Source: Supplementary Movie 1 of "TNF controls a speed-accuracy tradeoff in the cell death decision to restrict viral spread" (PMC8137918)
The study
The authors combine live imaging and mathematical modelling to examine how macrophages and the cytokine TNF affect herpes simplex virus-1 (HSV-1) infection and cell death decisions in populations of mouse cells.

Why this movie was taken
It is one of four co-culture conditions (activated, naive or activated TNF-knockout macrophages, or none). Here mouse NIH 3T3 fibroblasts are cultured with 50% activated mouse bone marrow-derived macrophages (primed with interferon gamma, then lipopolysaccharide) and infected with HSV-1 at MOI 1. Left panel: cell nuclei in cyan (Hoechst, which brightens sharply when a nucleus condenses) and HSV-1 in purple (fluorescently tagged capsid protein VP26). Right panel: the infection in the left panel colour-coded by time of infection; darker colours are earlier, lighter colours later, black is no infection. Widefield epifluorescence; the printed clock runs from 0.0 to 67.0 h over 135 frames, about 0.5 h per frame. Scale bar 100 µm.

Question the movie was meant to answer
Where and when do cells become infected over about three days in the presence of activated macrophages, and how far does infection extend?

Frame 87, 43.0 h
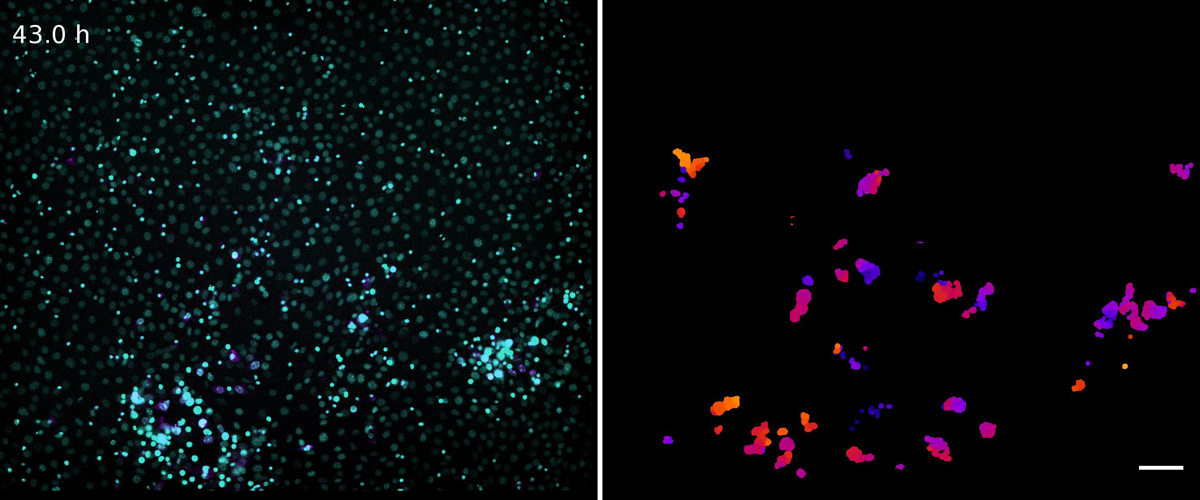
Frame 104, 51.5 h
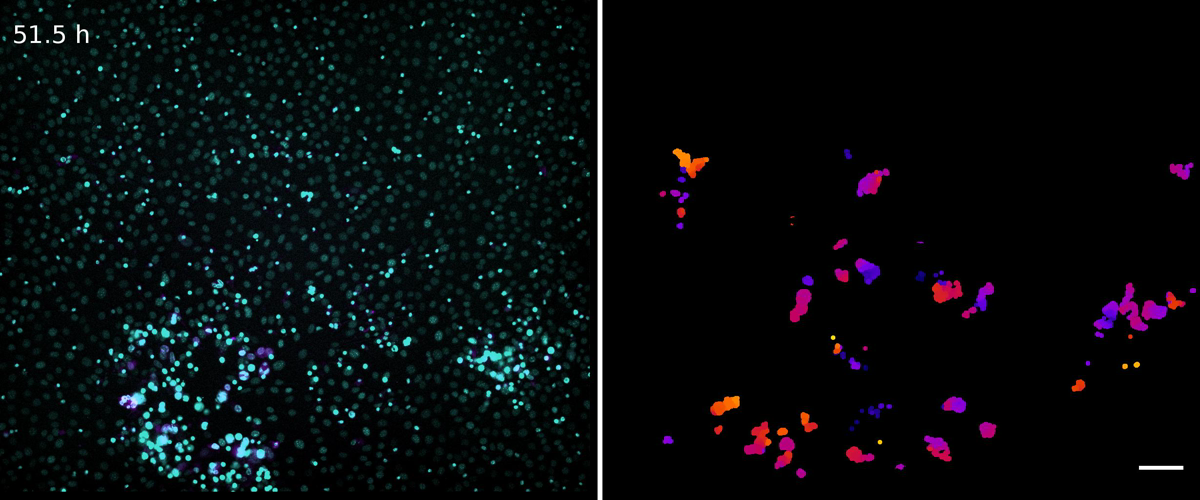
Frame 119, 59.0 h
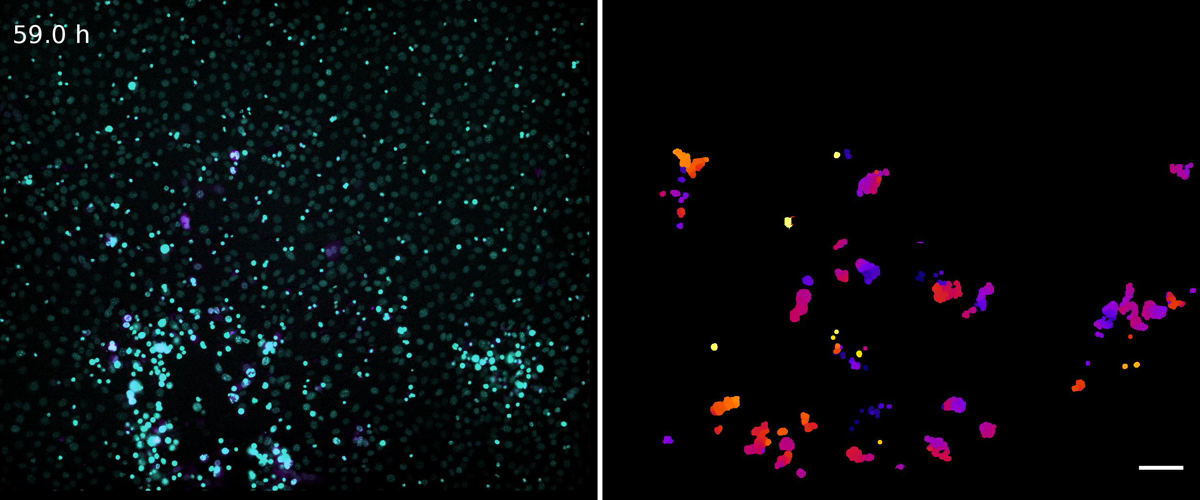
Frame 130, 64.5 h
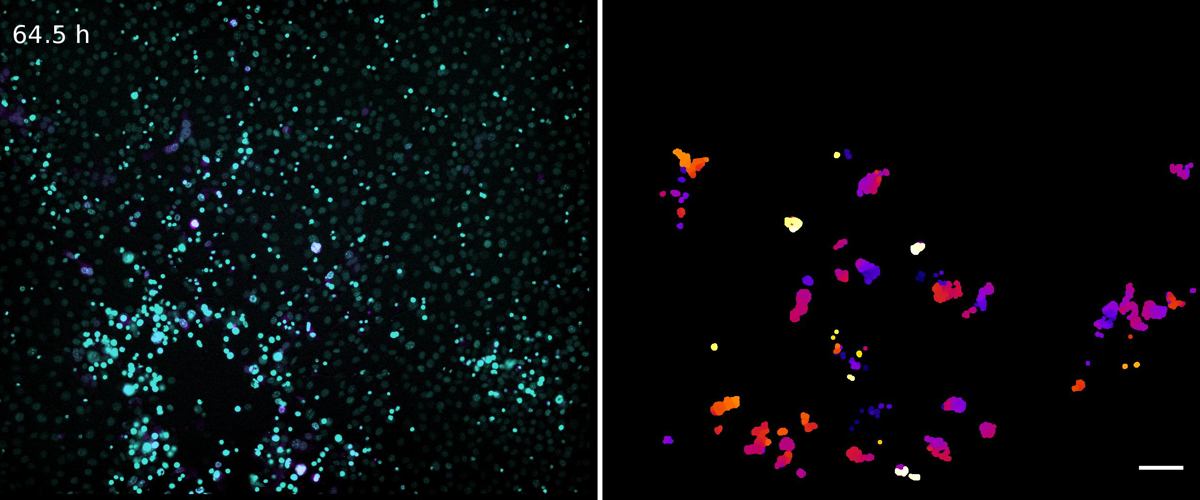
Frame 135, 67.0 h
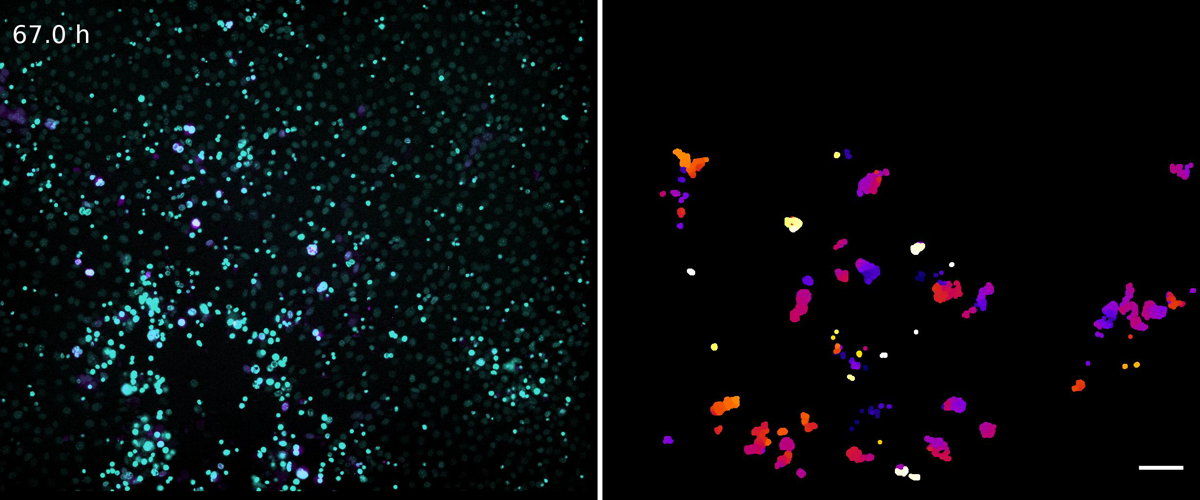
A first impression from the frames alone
A halo of condensed nuclei without VP26 builds up around the infected focus. Seen: large, round, smooth, Hoechst-bright nuclei accumulate around the lower-left focus from about 38–40 h and outnumber VP26-positive nuclei by 51.5 h. One large speckled nucleus was followed as it condensed between 39 and 41 h without gaining VP26. This differs from the early foci, where VP26 preceded collapse. Inference: neighbours die uninfected, or infected but before late gene expression, probably through local TNF. That would act as a firebreak whose tissue cost exceeds the visible infection. Alternatives are VP26 leakage from dead infected cells and gathering of macrophage nuclei. The smooth nuclei often stay whole for hours rather than fragmenting, so the death mode is also open.

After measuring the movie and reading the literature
Cells around virus foci die without showing virus
In one movie with activated macrophages, 24 of 37 followed cells collapsed and died without ever showing the virus coat protein, mostly nearer to infected cells than surviving cells were; why they died is untested.

Untested first: these movies carry no early viral reporter, macrophage label, TNF readout or death inhibitor, so the cause of the deaths is inference.

In the movie with activated macrophages, a crowd of large, bright, VP26-negative nuclei grows around the lower-left focus, from 9 at frame 70 to 31 at frame 104 and 40 at frame 135, while a dense virus-free box shows 0-1 (images). The right-hand focus does not follow: its count falls from 16 to 5. So the growing halo is seen at one of two foci.

A cyan-only corpse could once have been infected, so I followed nuclei through collapse. Of 37 sustained collapses at or after frame 60, 24 never showed VP26. By eye about four are tracking doubts and a few have a faint purple tinge. Leakage is real: half of newly condensed infected cells lose VP26 within about 12 hours, but only 4% lack it at collapse. The halo therefore mixes never-positive deaths, faded infected corpses and some small macrophage-like nuclei.

The 20 deaths kept lie a median 25 pixels from VP26, against 59 for live nuclei in the same frames. Only 8 of 20 are within 20 pixels, a minority are far away, and clustering makes the p value optimistic. Still, in this field the deaths are not uniform.

The sister movies are less decisive than they look. The VP26-negative share of collapses is 16/22 with activated macrophages, 13/112 with naive, 12/178 with TNF-knockout and 2/48 without macrophages. But the absolute numbers in the three co-cultures are alike. The share differs because many more infected cells die in the controls. The control events were not checked by eye, and uninfected cells run out there. TNF dependence of these deaths is neither shown nor excluded.

The source paper already claims that TNF kills cells faster and with more errors, with dead uninfected cells outnumbering dead infected ones at higher doses (Figs 3E and 4E). What I did not find there is location: Fig. 1 plots infection only for the co-cultures, and the model lets uninfected cells die independently of infected neighbours.

Two readings remain: cells infected but too early to make a late capsid protein, or uninfected neighbours killed by something local. I lean to the first because HSV foci are ringed by antigen-negative cells with shut-off translation, but VP26 before collapse did not clearly exceed matched survivors (13/20), so the movie cannot decide.

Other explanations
VP26 leakage from infected corpses: real, certainly adds cyan-only corpses to the halo, so the halo count is not a count of never-infected deaths. It cannot explain nuclei negative before and at collapse (24 of 37). Sole explanation about 8%.
Macrophage gathering: small bright nuclei in the focus box rise from 48 (frame 40) to 76 (frame 119), and are part of the bright crowd. Against: tracked events begin as dim oval fibroblast-like nuclei. Sole explanation about 6%.
Tracking error: about 4 of 24 doubtful by eye; the same tracker checks of 48 negative without macrophages, but 13 and 12 in the other co-cultures, where small macrophage nuclei can cause swaps, so the error rate there is unknown. Sole explanation about 6%.
Mitosis: largely removed by requiring 4 h or more of brightness.
Uniform TNF toxicity: disfavoured by the reference box (0-1 large bright nuclei) and the distance test, within this one field.
Death mode: not readable from Hoechst alone.

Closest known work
PMC8137918 (opened; source): nearest. Same death of VP26-negative cells under TNF, as bulk counts with recombinant TNF. Left as new: the deaths lie near virus (20 tracked deaths, one field). PMC6070287 (opened at passages): HSV foci ringed by cells with translation shut-off, little or no ICP4 and no VP5; same geometry, but no macrophages, TNF or death. Abstracts only: PMC3547953 (TNF-mediated bystander apoptosis of monocytes, bacteria), PMC5156923 (infected and bystander death in HCV cultures), PMC8608315 (spatial plaque model with interferon). In 7 searches I found no paper with tracked VP26-negative deaths mapped around HSV foci; the search covers open titles and abstracts only.

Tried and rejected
1. First event detector (956 events): mitoses and swaps with macrophage nuclei; replaced by stricter filters and eye checks. 2. Segmentation run of a check returned nothing; rerun in a check. 3. Largest-gap measure for the hole: failed. 4. VP26 before collapse against matched survivors: 13/20, 13/20, 11/20, no support for early infection. 5. Macrophage proximity: raised, but confounded by fragments. 6. Build-up at the right-hand focus: absent, 16 falling to 5. 7. Absolute VP26-negative collapses: 16, 13, 12 in activated, naive, TNF-KO, so my earlier wording that such deaths are rare without TNF was withdrawn. 8. Right-panel map (4% of field flagged) not used as truth; it visibly misses purple cells.

